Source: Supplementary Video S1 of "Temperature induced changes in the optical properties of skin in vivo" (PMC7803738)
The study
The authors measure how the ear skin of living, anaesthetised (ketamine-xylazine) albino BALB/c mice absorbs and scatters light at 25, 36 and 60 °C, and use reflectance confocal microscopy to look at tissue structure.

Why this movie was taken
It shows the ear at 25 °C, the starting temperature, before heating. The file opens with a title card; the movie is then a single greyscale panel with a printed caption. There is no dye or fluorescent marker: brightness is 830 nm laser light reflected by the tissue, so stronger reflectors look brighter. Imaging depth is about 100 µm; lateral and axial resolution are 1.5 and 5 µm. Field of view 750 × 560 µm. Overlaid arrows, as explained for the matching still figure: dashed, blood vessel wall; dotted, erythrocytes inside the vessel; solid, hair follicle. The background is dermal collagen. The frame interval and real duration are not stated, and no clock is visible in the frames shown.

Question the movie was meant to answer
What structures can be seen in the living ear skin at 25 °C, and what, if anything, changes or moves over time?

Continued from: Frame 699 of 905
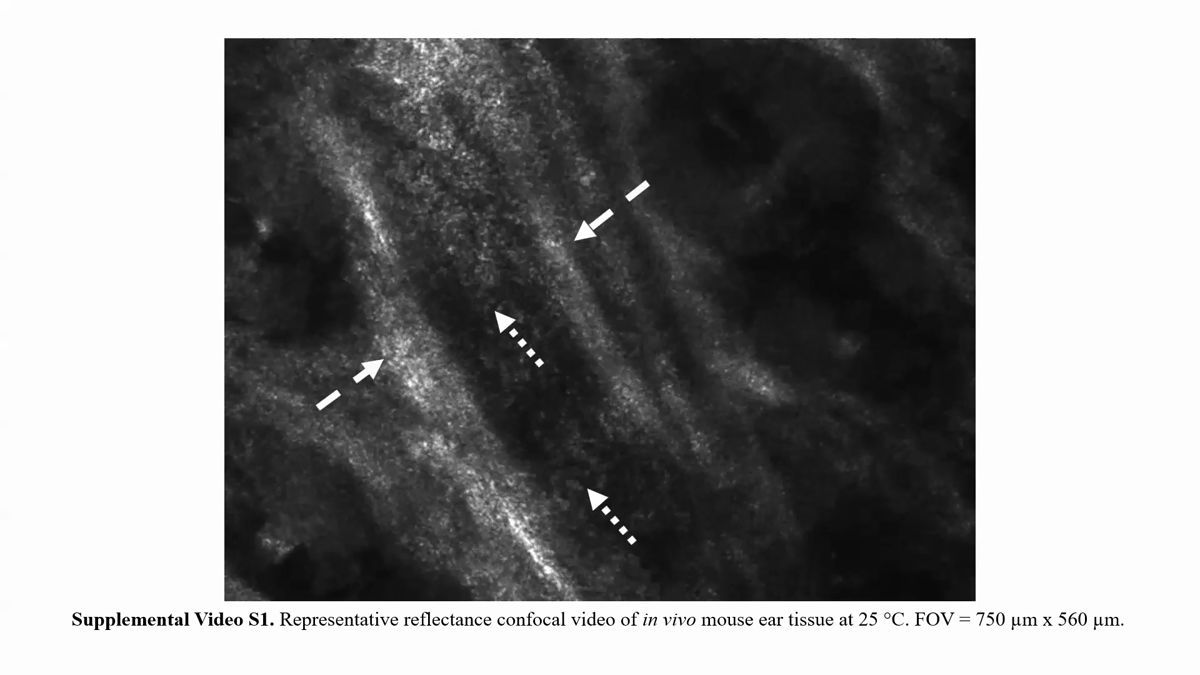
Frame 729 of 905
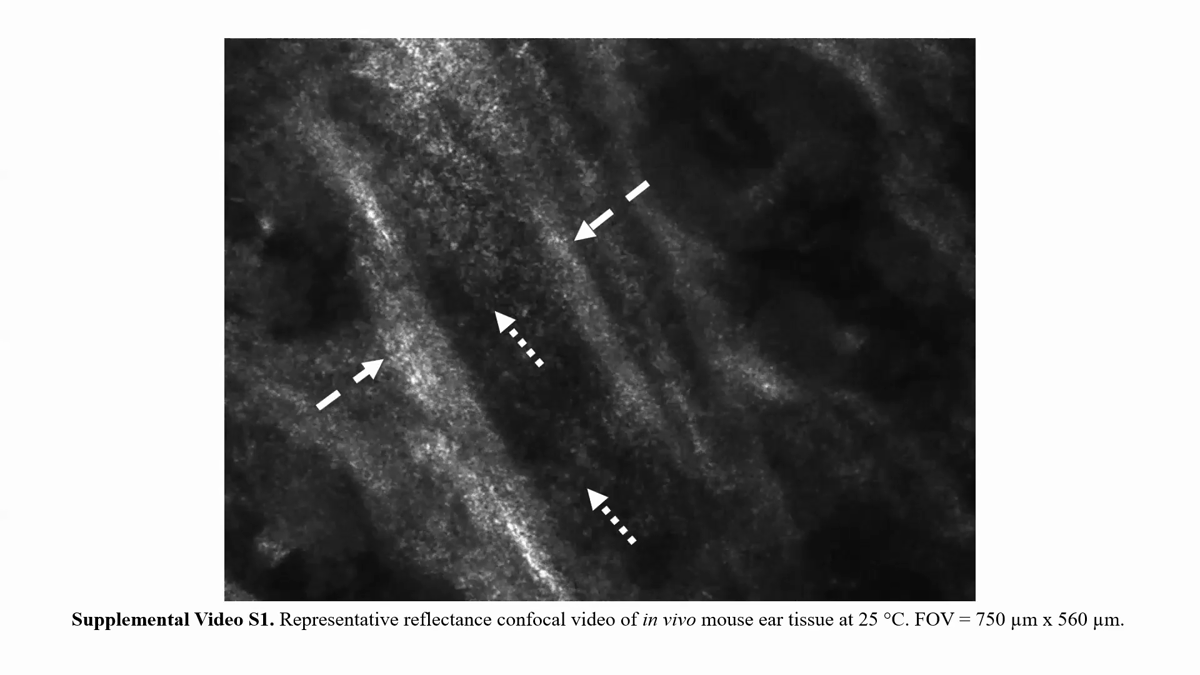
The ear makes only small, reversible movements of a few micrometres, probably driven by breathing or pulse, while the wide vessel stays in the same apparently perfused state. The small spot outside the upper wall brightens once and fades again, and the thin strand further along the same side varies slightly in sharpness. Across the whole recorded sequence their changes are essentially unrelated, so they give no support for a rocking motion that brings one into focus as the other leaves. The strand persists throughout and is probably collagen or other connective tissue running beside the vessel; the spot could be fixed tissue or a reflection from the narrow channel it borders.

In the lumen, the faint grains of the darker middle and lower stretch are replaced from view to view, and erythrocytes passing through remain the best explanation. The coarse upper grains mostly keep their arrangement. The marked walls keep their spacing, so there is no visible constriction or dilation. All these views repeat ones shown earlier, so nothing new has happened to the tissue.

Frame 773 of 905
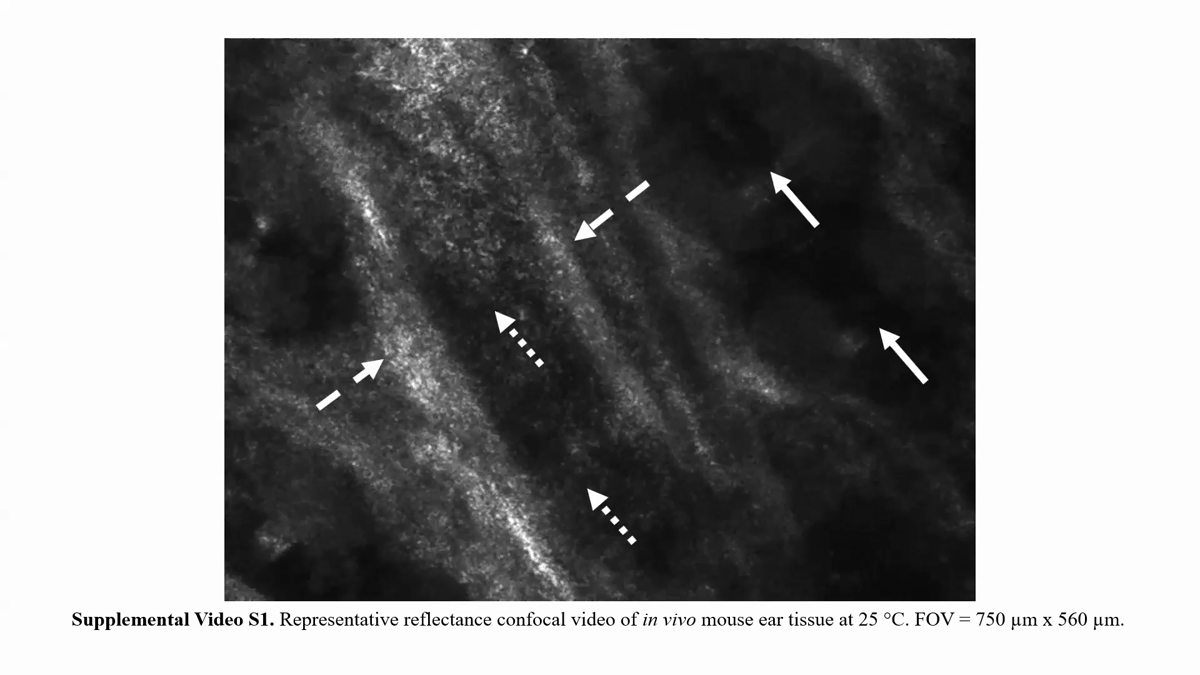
The authors now identify dark, rounded structures in the dermis beside the vessel as hair follicles, which supports my earlier guess. A follicle is mainly a sleeve of epithelial keratinocytes with little fibrillar collagen, so it should return less light than the surrounding dermis. Without melanin, an albino hair adds little pigment contrast, though its keratin still scatters. The marked bodies look roughly 100 to 200 µm across, large for a single mouse ear follicle, so they probably include attached sebaceous glands, or an obliquely cut follicle. The faint spot at the edge of the lower one could be sheath collagen or hair keratin.

The follicles keep their outlines, and even their faint texture persists from view to view, as expected for anchored tissue. The equally dim middle and lower lumen of the vessel loses its texture between views, and that contrast favours passing erythrocytes over noise or speckle alone. The coarse grains of the upper lumen behave more like the follicles, mostly staying in place. The walls keep their spacing.

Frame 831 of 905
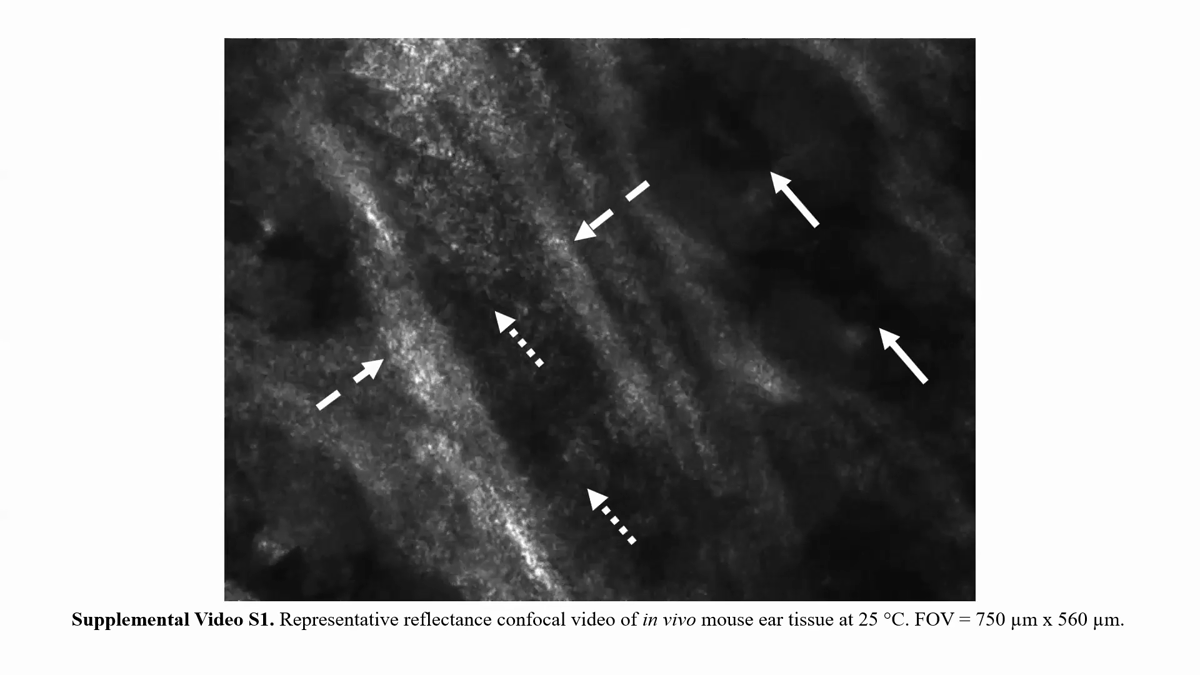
The wide vessel remains in its apparently perfused state, with no new event. Faint grains in the darker middle and lower lumen are replaced in each view, while both marked walls keep their spacing. Erythrocytes crossing the focal plane still explain this best, though no cell can be followed to give direction or speed.

The upper lumen behaves differently. Bright grains lie along an oblique line just below the bright patch, always in nearly the same place, with a dark band beside them; the line looks sharper in some views than others, but it does not go away. This is best explained as a fixed structure, probably obliquely cut vessel roof, with blood or speckle flickering over it.

The walls shift only by a few micrometres, as before, and the follicles and unheated collagen keep their form. In this interval the recorded sequence again reaches its end and starts over, so the last views are the first ones repeated, not a return of the tissue to an earlier state.

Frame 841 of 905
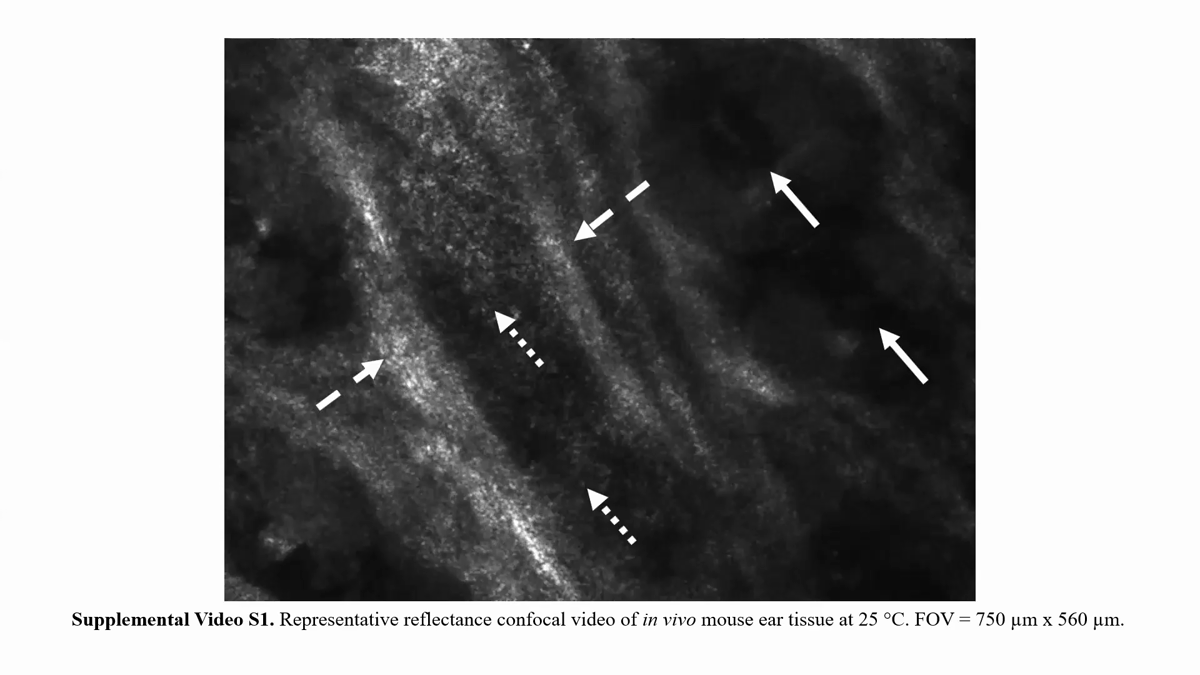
The ear tissue is displaced briefly, probably by a breath or pulse, while the wide vessel stays apparently perfused. At mid-vessel level both walls and the spot beside the lower follicle shift together by roughly 10 µm, and the lower end of the marked wall shifts by about 6 to 8 µm the opposite way. Structures at one level move together and the spacing of the walls is unchanged, so motion during line-by-line scanning explains this better than smooth muscle changing the vessel's diameter.

This is the same movement already shown around frames 75 to 91 and 229 to 239: even the faint lumen grains match those views. It is therefore one recorded movement seen again, and it cannot be counted as a second breath or used to judge a rhythm.

The faint grains in the middle and lower lumen are replaced between views, which fits passing erythrocytes. The oblique line of grains in the upper lumen stays, which supports vessel roof. The follicles and collagen keep their form.

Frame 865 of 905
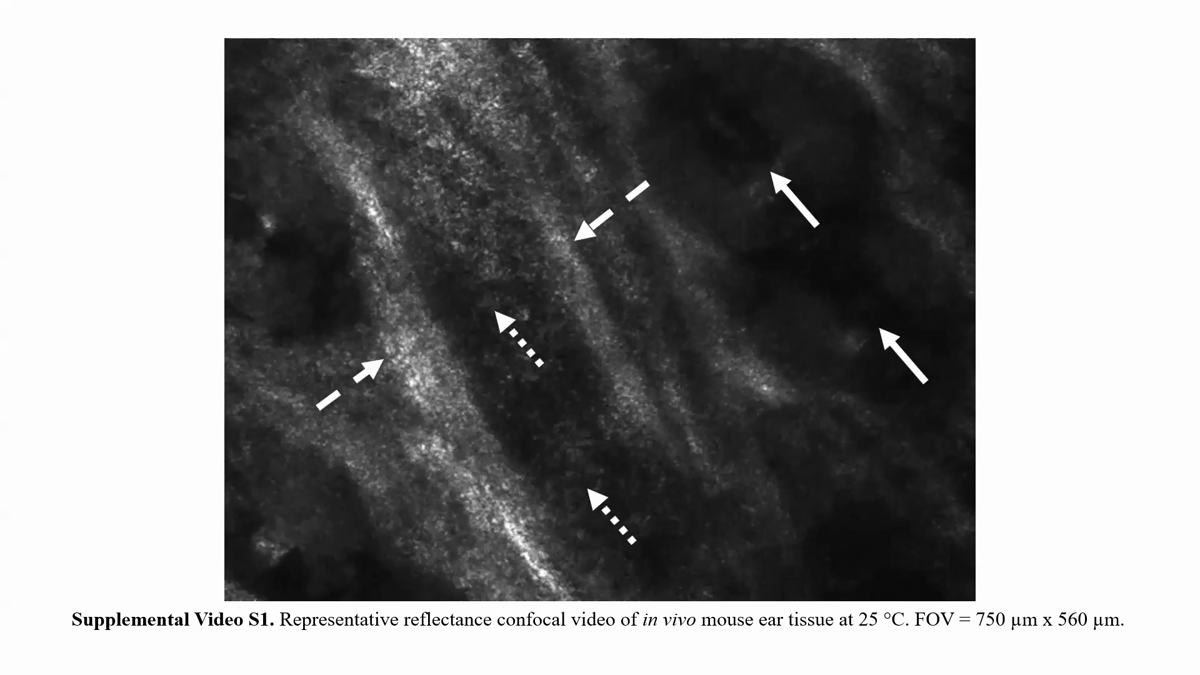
The ear tissue recovers from its displacement, and the wide vessel goes on in the same apparently perfused state. The lower wall and adjoining dermis move back by roughly 7 µm, later make a smaller excursion, and return again, so the displacement is elastic and leaves no lasting deformation. A breath or pulse moving the ear would do this. The thin strand and the small spot outside the upper wall vary a little in brightness, but not in step with these shifts, so they do not show that sideways movement and focus are linked.

The faint grains in the middle and lower lumen are replaced in each view, even when the walls are nearly still, which favours passing erythrocytes over tissue motion. The coarse grains of the upper lumen mostly move with the tissue and keep their arrangement, as fixed vessel roof would. The walls keep their spacing, and the follicles and collagen keep their form.

These views, too, were shown before, so the recovery is the one already seen around frames 239 to 267.

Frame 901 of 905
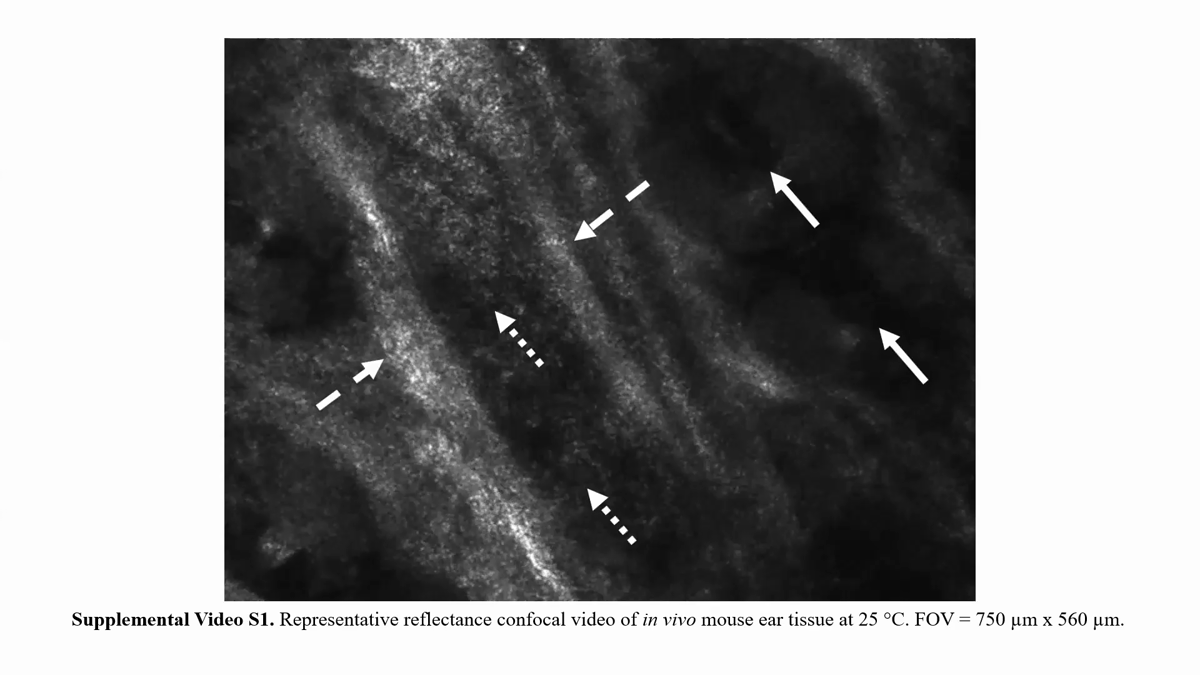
The ear ends the movie as it began: living dermis with an apparently perfused vessel, displaced only briefly by whole-tissue motion. The faint grains in the middle and lower lumen are replaced in every view while the walls move by only a few micrometres and the surrounding tissue keeps its texture, which again favours passing erythrocytes.

At the end the lower wall shifts by about 6 µm. Dark oblique bands cross the upper lumen below the bright patch, sharper in this view than in some others; they lie in the same place in every view, so they are fixed structure, probably folds or collagen of the obliquely cut vessel roof, and not a blood pattern.

This closing view was shown several times before, so the movie ends partway through a repeat and its last frame is not the final state of the tissue. The walls show no width change, and follicles and collagen keep their form. At 25 °C the movie thus shows steady architecture and probable blood movement in the wide vessel, and perhaps in the narrow channel beside it, but not flow speed, direction or vessel type.

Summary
The ear dermis is a collagen scaffold that anchors hair follicles and carries blood vessels; reflectance differences among these tissues provide the contrast. After the title card (frame 1), the live views from frame 53 show a wide vessel between two strongly reflecting walls about 130 µm apart. The recording is short: about 30 different views, each held for several frames, run to roughly frame 216 and are then repeated to the end while arrows are added. Within them, faint grains in the darker middle and lower lumen are replaced almost completely from one view to the next, while walls, follicles and equally faint dermis keep their texture. Erythrocytes crossing the thin focal plane explain this best. The coarse grains of the upper lumen mostly stay in place and are probably vessel roof. The tissue makes small, reversible shifts of up to about 10 µm, probably from breathing or pulse; the movement at frames 75–95 is the one seen again at 229–243 and 831–845. The vessel shows no constriction or dilation, and the collagen and follicles keep their form.

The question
The movie answers the question partly. The structures are clear: vessel walls (marked by frame 583), erythrocytes in the lumen (marked by 507), follicles (marked by 773) and surrounding dermal collagen. Over time, the grains of the middle and lower lumen change while the tissue around them persists (compare neighbouring views such as 87, 93 and 97), so the vessel is probably perfused. The paper's companion movie supports this: a similar vessel loses its texture between views early on, but after heating to 60 °C the texture of that region holds. The tissue moves slightly and recovers. Frames about 150 apart (357 and 507) are the same image, so they cannot be compared as early and late states. No cell can be followed, and without a frame interval the movie gives neither flow speed nor direction. It covers only 25 °C, so it is a baseline and cannot show an effect of heating.

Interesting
1. A narrow dark channel beside the wide vessel, outside its marked wall, also renews its texture more than the tissue on either side. It could be a second, smaller blood vessel, perhaps the paired artery; a lymphatic, a nerve or a gap between collagen bundles fits the renewal less well, though changes of focus at its edges could contribute. My confidence in a small vessel is moderate, in artery low. Doppler OCT, with staining for smooth-muscle actin and LYVE-1, would separate these.

2. Blood renewal is strongest in a strip about 60–85 µm wide against the lower wall, narrower than the 130 µm between the marked walls. The vessel probably tilts, so the plane cuts its roof at the upper end and wall along one side; slower flow there is an alternative. My confidence is moderate; a depth stack with a fluorescent plasma tracer and labelled erythrocytes would test it.

3. The marked follicle bodies span roughly 100–200 µm, large for single mouse ear follicles. Attached sebaceous glands could explain this, although their lipid often reflects well, so their darkness is puzzling; oblique or out-of-focus tissue is possible. My confidence is low. Depth stacks followed by lipid staining and histology of the same site would show what they contain.

